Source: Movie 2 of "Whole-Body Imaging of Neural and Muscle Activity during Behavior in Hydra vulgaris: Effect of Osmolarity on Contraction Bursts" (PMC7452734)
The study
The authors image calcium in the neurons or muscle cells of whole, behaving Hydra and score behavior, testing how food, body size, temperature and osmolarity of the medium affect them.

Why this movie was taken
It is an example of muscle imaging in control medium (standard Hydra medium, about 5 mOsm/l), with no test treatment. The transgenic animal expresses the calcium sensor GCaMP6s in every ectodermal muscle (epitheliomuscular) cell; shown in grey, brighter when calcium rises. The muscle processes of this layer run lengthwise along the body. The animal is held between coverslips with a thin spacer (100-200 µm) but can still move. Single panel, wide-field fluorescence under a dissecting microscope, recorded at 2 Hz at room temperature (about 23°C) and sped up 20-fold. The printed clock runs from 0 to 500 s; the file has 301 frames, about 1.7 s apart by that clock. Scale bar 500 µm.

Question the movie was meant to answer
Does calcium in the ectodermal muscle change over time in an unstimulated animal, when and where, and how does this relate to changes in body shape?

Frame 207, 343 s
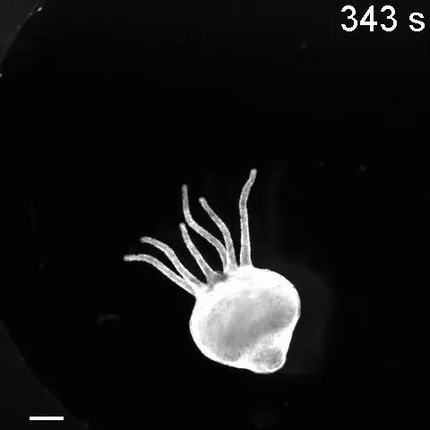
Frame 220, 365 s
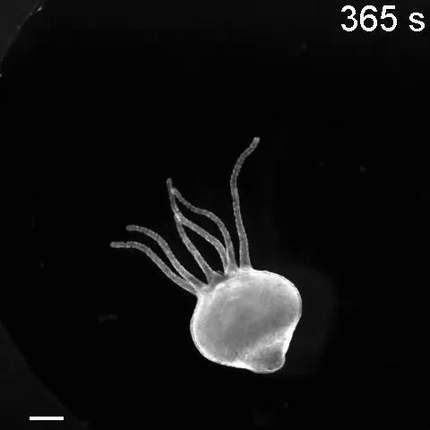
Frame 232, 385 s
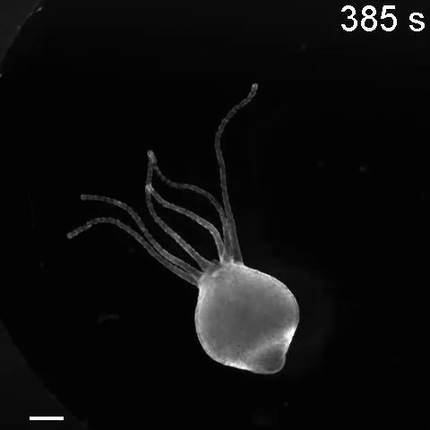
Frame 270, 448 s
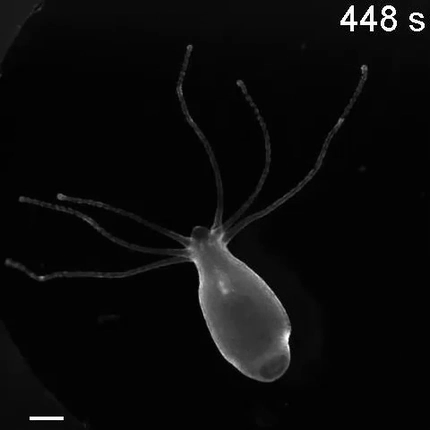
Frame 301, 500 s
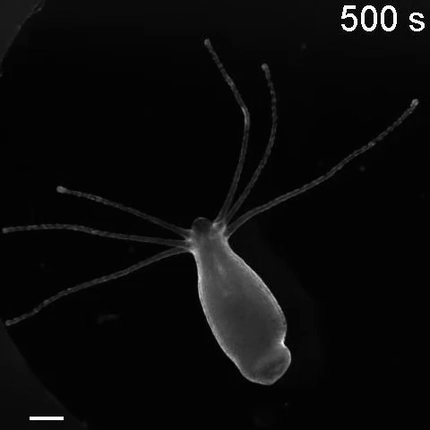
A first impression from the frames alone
The ring site becomes active again about 100 s later and flares without starting a burst. Frames show: after the second burst a faint patch appears at about 400 s at nearly the same body position. It stays modest, flares and elongates at about 445-450 s, and fades by about 463 s with faint traces left. No trunk pulse follows by 500 s. Inference: recurrence at one site suggests a fixed focus, such as a sensitised or injured cell group, a local pacemaker, or a structure lying there. The lack of a following burst weakens the idea that this focus triggers contraction. The second event did not form a ring, so spread may depend on tissue state or refractoriness.

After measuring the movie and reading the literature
A muscle-layer spot lights up twice in Hydra
In one resting Hydra, a small spot on the upper body brightened after both recorded contraction bursts, in nearly the same place; the second time it glowed dimly, flashed as a short lengthwise streak and faded, with no body contraction before the recording ended.

First, the limits. This is one animal with two events. Same-cell tracking was not reliable because the burst between the events saturates the image, and a test of whether the second patch moves with the wall came out against it.

A resting, lightly compressed Hydra with a calcium sensor in its ectodermal muscle shows two contraction bursts (pulses at 82-220 s and 298-368 s). After each (2 of 2), a small bright spot appears on the upper column. 

The first starts at about 252 s, spreads slowly (65 to 650 px between 258 and 295 s, about 4 um/s in radius) and hollows into a ring by eye. As burst 2 begins the ring is distorted with the body, so it belongs to the wall.

The reader's second event is real. A dim patch appears at about 400-405 s, holds a contrast of about 1.32-1.37, flares to 1.60 at 450 s, falls to 1.30 by 463 s and leaves a trace at 500 s. The flare is a lengthwise streak about 450 um long, mostly lit within 2-3 frames and fading over about 15 s. That fits longitudinal ectodermal muscle, an inference. No trunk pulse follows.

Is it the same site? Flow tracking in both directions puts the events about 60-120 um apart, and body fractions differ by 5-10 px. This supports the same region, not the same cells. The dim patch also slips about 150 um against wall texture beside it: activity moved between cells, or part of the glow lies deeper or in the gut. Weaker brightenings occur elsewhere in the upper column, including before burst 1 and at 498 s, so the site is not unique.

Both spots appear about 32 s after the last pulse. That may be linked to relaxation or may be unmasking as burst calcium falls; two events cannot decide.

On triggering, a ring preceded 1 of 2 bursts, and 1 of 2 patches was followed by a burst. The patch is therefore not necessary here. About 97 s passed without a burst after the second onset, against 46 s after the first, but the file ends 50 s after the flare. Pacemaker, wound and compression explanations are untested.

All the paper's figures were opened; they and the text read treat whole-body activation only. The nearest paper opened, PMC11925399, establishes that Hydra epithelium is excitable. The most relevant muscle-map and model papers were not readable, so absence from print is not shown.

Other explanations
(1) A bright object in gut contents, endoderm or the far wall accounts for the dim second patch, with the flare as separate ectodermal activity: ~30%. For: the slip against adjacent wall texture and the small steady trace at (225,292-293) to 500 s. Against: its edge width (2.5-3.2 px) matches the first, wall-borne patch (2.6-3.0 px), so no defocus is measurable; it rises and falls in place. An activity front moving between wall cells would also produce the slip; in the first event too the ring's footward edge stayed put while tissue beside it moved headward. (2) Injury or coverslip contact, bud or wound as the cause of a wall signal: ~15%, overlapping the main explanation. For: compression under 100-200 um spacers. Against: no visible wound, bulge or lasting mark; untested. (3) Unmasking of a continuously active patch as burst calcium falls: ~10%. For: both onsets are ~32 s after the last detected pulse (220 to ~252 s; 368 to ~400 s), and bursts saturate the site. Against: the patch then rises and flares while its surroundings fall. (4) Display, compression or frame artefact: <3%; no duplicate frames, and the second event spans >50 frames.

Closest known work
Nearest opened: PMC11925399 (by keyword). Same: states that all Hydra epithelial cells are excitable with calcium action potentials that drive myonemes, and describes recurrent local tissue events. Different: regenerating fragments, local stretching rather than calcium in the passages seen. PMC7452734 (opened): same movie, only whole-body bursts treated. PMC13004499 (opened by keyword): the match was a citation of the muscle map only. Not readable here: Szymanski and Yuste 2019 (Curr Biol, muscle activity map), Wang et al. 2023 (PMC10089167, a check returned not open), Agam and Braun 2023 (calcium fluctuations); any may already describe this. What is left as new, if they do not: recurrence in one upper-column region after 2 of 2 bursts in an intact adult, once as a slow ring and once as a fast streak.

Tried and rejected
First blob script returned no output. Thresholded areas are dominated by the body edge before onset and merge with neighbouring wall signal from frame 264 on, so they were not used for the late second event. Hole counting missed the ring visible by eye. Edge width did not separate wall from deeper sources; the flare is slightly wider (up to 3.5 px) than the first patch. Difference images in the neck carry motion residue. Rejected: duplicated frames, saturation during the events, a hidden trunk pulse after the flare, and the patch being required for a burst.

